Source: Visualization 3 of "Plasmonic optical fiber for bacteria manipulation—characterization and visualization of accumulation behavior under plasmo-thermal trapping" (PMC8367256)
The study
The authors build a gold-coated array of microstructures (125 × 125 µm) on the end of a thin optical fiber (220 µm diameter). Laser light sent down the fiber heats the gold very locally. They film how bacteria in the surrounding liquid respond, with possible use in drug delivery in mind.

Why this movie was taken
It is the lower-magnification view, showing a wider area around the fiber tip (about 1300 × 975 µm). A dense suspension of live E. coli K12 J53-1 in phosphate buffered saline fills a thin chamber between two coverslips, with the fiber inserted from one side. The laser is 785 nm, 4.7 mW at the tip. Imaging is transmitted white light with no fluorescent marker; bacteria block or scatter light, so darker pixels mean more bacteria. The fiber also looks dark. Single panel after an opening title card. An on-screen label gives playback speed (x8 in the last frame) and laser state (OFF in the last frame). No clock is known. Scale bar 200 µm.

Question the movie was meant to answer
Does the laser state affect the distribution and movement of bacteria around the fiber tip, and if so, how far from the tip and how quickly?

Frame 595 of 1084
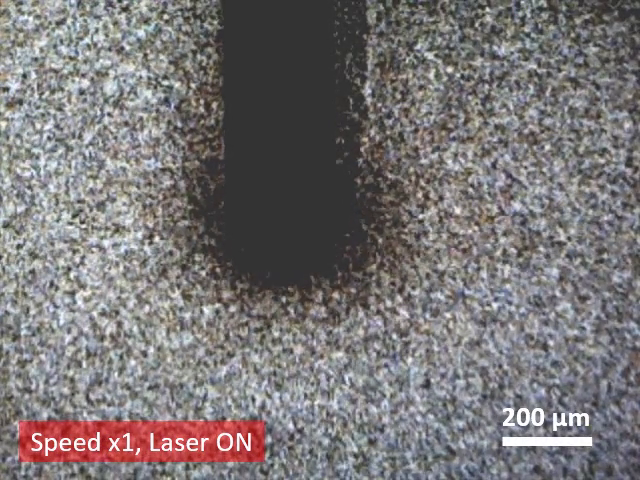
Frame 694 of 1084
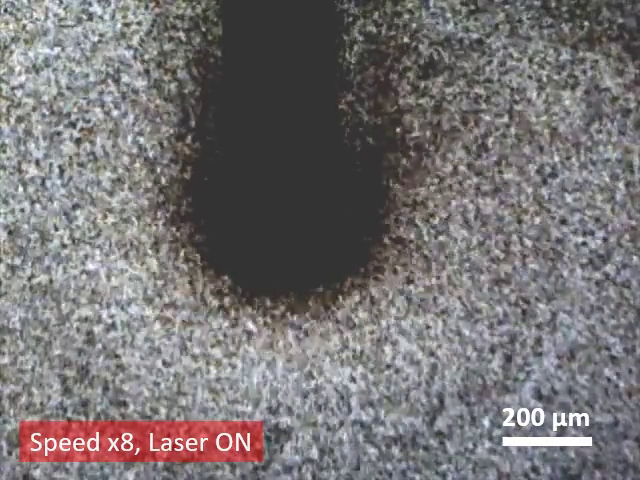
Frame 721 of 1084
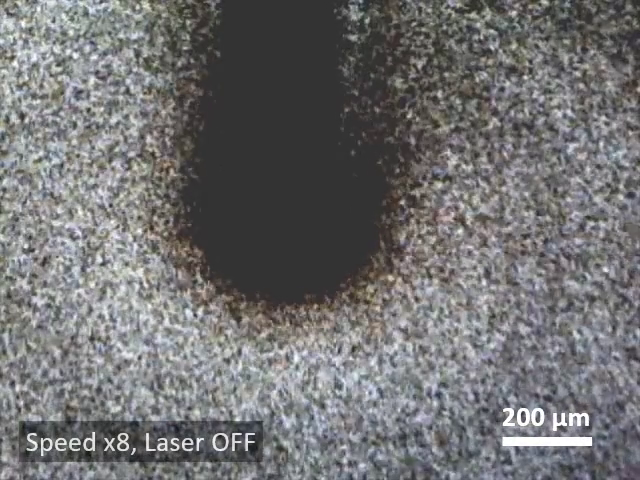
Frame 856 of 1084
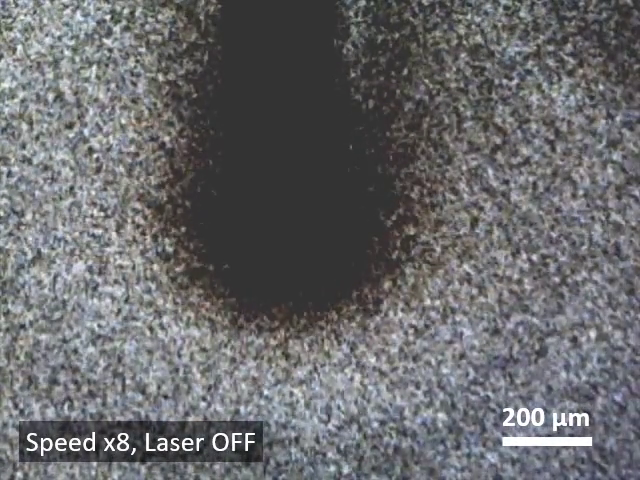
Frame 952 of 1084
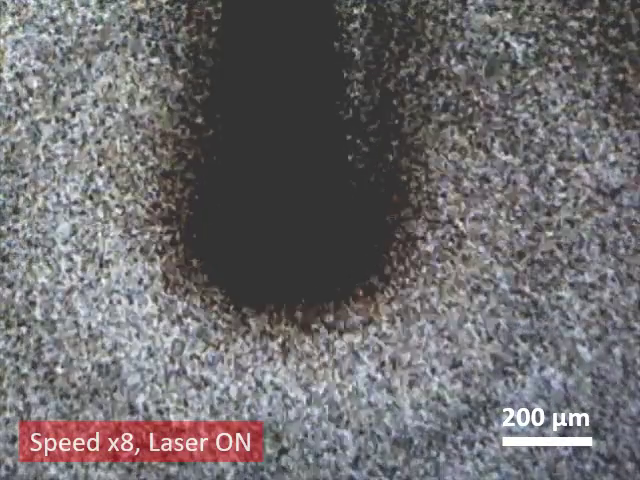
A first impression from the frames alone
The crowd outlives both heat and inflow: it assembles in seconds but does not finish dispersing in about a minute. The frames show the inward drift ending as the laser label goes off, while the opaque bulb persists. Its front advances a little over 20 µm in the next ~35 s (assuming about 30 fps and x8), then hardly moves in the following ~20 s. Brownian motion should give only about 5 µm in 35 s and free swimmers could go 100 µm or more, so neither fits alone. The slowing front could mean a dense suspension slumping and then settling, crowd-hindered motility, weak cell-cell or cell-gold cohesion formed while packed, or a motile minority leaving. Holding therefore seems not to need the flow that gathers the cells.

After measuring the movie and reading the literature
Gathered bacteria spread slowly once heating stops
In two movies, switching off the heating laser leaves the dense crowd of E. coli in place only briefly: where it can be resolved it spreads and thins faster than Brownian motion would allow, with a faint outward creep of the bacteria nearest it, for a reason that is still untested.

First, what cannot be tested: why the crowd spreads. There are no killed or flagella-less cells, no density-matched buffer and no side view, and the crowd's interior is clipped to one grey level. 

The persistence is real. In the main movie an opaque bulb remains about 62 s after the first switch-off. Its front advances 32-40 um in 36 s and 3-8 um in the next 22 s, although it was already advancing before the switch-off. That the crowd is held together is not supported. In the one switch-off where the crowd is resolved (Visualization 2), it widens from 42 to 63 um, its peak more than halves and its dark core shrinks while its outer edge moves out. In such a spreading crowd an edge drawn at one grey level can stall by itself. For the denser crowd of the main movie this is inference.

Inflow is not what keeps it there: about 20-25 um/s falls to 0.2-0.4 um/s within 3 s. 

Spreading in Visualization 2 is positive in 3 of 3 directions at 12-38 um2/s, against about 0.3 for Brownian motion, which barely changes the modelled profile in either movie. 

Bacteria beside the crowd also creep outward after 3 of 3 switch-offs. In Visualization 2 all 19 windows nearest the crowd point outward at 0.27 um/s, against 10 of 20 before the laser, and the speed is steady across time lags. In Visualization 3 the nearest windows point outward (8/8 and 10/10; then 4/5 and 9/9), but the speed changes with lag, so only the direction is firm. Further out there is no creep. 

A heavy crowd slumping would give such creep, but the measured creep does not explain the spread, and several profiles are fitted best by plain enhanced spreading with no drift. Far-field texture in Visualization 2 looks near-Brownian, yet Visualization 3 gives a value about ten times higher. Swimmers leaving the crowd therefore remain equally possible.

The source paper already says the bacteria 'slowly diffuse away' and plots it for 67 s in five directions; its velocity maps cover the laser-ON phase. The nearest outside result is ultrasound-gathered E. coli, which swim apart in seconds, more slowly after long confinement.

Verdict: persistence and slow dispersal are published; cohesion is not needed where it can be tested. What remains new is modest: a spreading rate from one switch-off and a weak outward creep from three.

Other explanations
(1) Swimming minority or crowd-enhanced active diffusion: about 40%, not separable from a slump here. For: profiles fit by D of 10-30 um2/s without drift; correlation lower beside the crowd (0.57-0.63 v 0.72-0.77 far). Against: far-field texture in Visualization 2 takes ~8 s to half-decorrelate at ~2 um, ~0.2 um2/s by my estimate, so the visible majority there looks near-Brownian. Against that: Visualization 3 texture gives up to ~2 um2/s, about ten times more, and codec static pattern can bias the estimate low. Cells inside the crowd were not measured.
(2) Cohesion to cells or gold: about 10% as main cause. Against: core shrinks in 1 of 1 resolved case. Open: an adherent core below the display floor, especially in the denser main-movie crowd.
(3) Residual heat or inflow: about 5%. Falls to ~1-2% within 3 s and has the wrong sign; a weak far-field inflow fades over ~10-30 s.
(4) Display or exposure artefact: explains the seemingly intact core and may inflate the front motion in the main movie (brightness drop, front already moving). Does not explain the core shrinking or texture creep in Visualization 2.
(5) Zoom or focus change: unlikely; creep falls with radius and is absent beyond 260 um.

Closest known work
Nearest outside paper: PMC5856742 (opened, passages): E. coli clustered by ultrasound; after the field is cut they leave within ~5-10 s by swimming, with exponential decay; longer confinement slows spreading and ~3 h leaves an entangled core that sediments. Same question, different force; swimming cells, levitated.
PMC8367256 (source; opened): same data; persistence and 'slow diffusion' plotted, release not quantified.
PMC10353699 (opened, passages): same fiber method; non-motile Klebsiella accumulate strongly, motility did not seem to contribute; no release analysis in the passages read.
PMC8901786 (opened, passages): graphene-oxide heating; silica beads disperse as a 'swarm' on switch-off and re-gather; no spreading law in the passages read.
PMC5883006 (opened, passages): concentrated motile B. subtilis expand by swim pressure, diffusive-like or explosive.
PMC5662569 (opened, passages): fiber-driven convection gathers microspheres; no release analysis seen.
Left as new: for this heated-fiber crowd, a measured spreading rate (1 switch-off) well above Brownian, and weak outward creep near the crowd (3 of 3 switch-offs).

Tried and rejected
Clipped pixels alone as front: core hidden at grey 51. Gaussian fit in Visualization 3: only the tail is visible, D_eff 8-29 um2/s, not relied on. Whole spread by measured drift: fails. Drift speed in Visualization 3 as a number: fails the lag test, only sign kept. Claim that creep is coherent at 150-220 um in Visualization 2: weakened, as 36/48 control windows also point outward (+0.06 um/s). Claim that most cells are non-swimming: narrowed to far-field texture of Visualization 2, because Visualization 3 gives ~10 times more. Mass conservation in a fixed window: unusable, mass enters from the core. Black level unknown, so 50, 30 and 0 tried. Density-current searches gave nothing close. Cannot be run here: killed or flagella-less cells, density-matched buffer, unclipped exposure, side view.

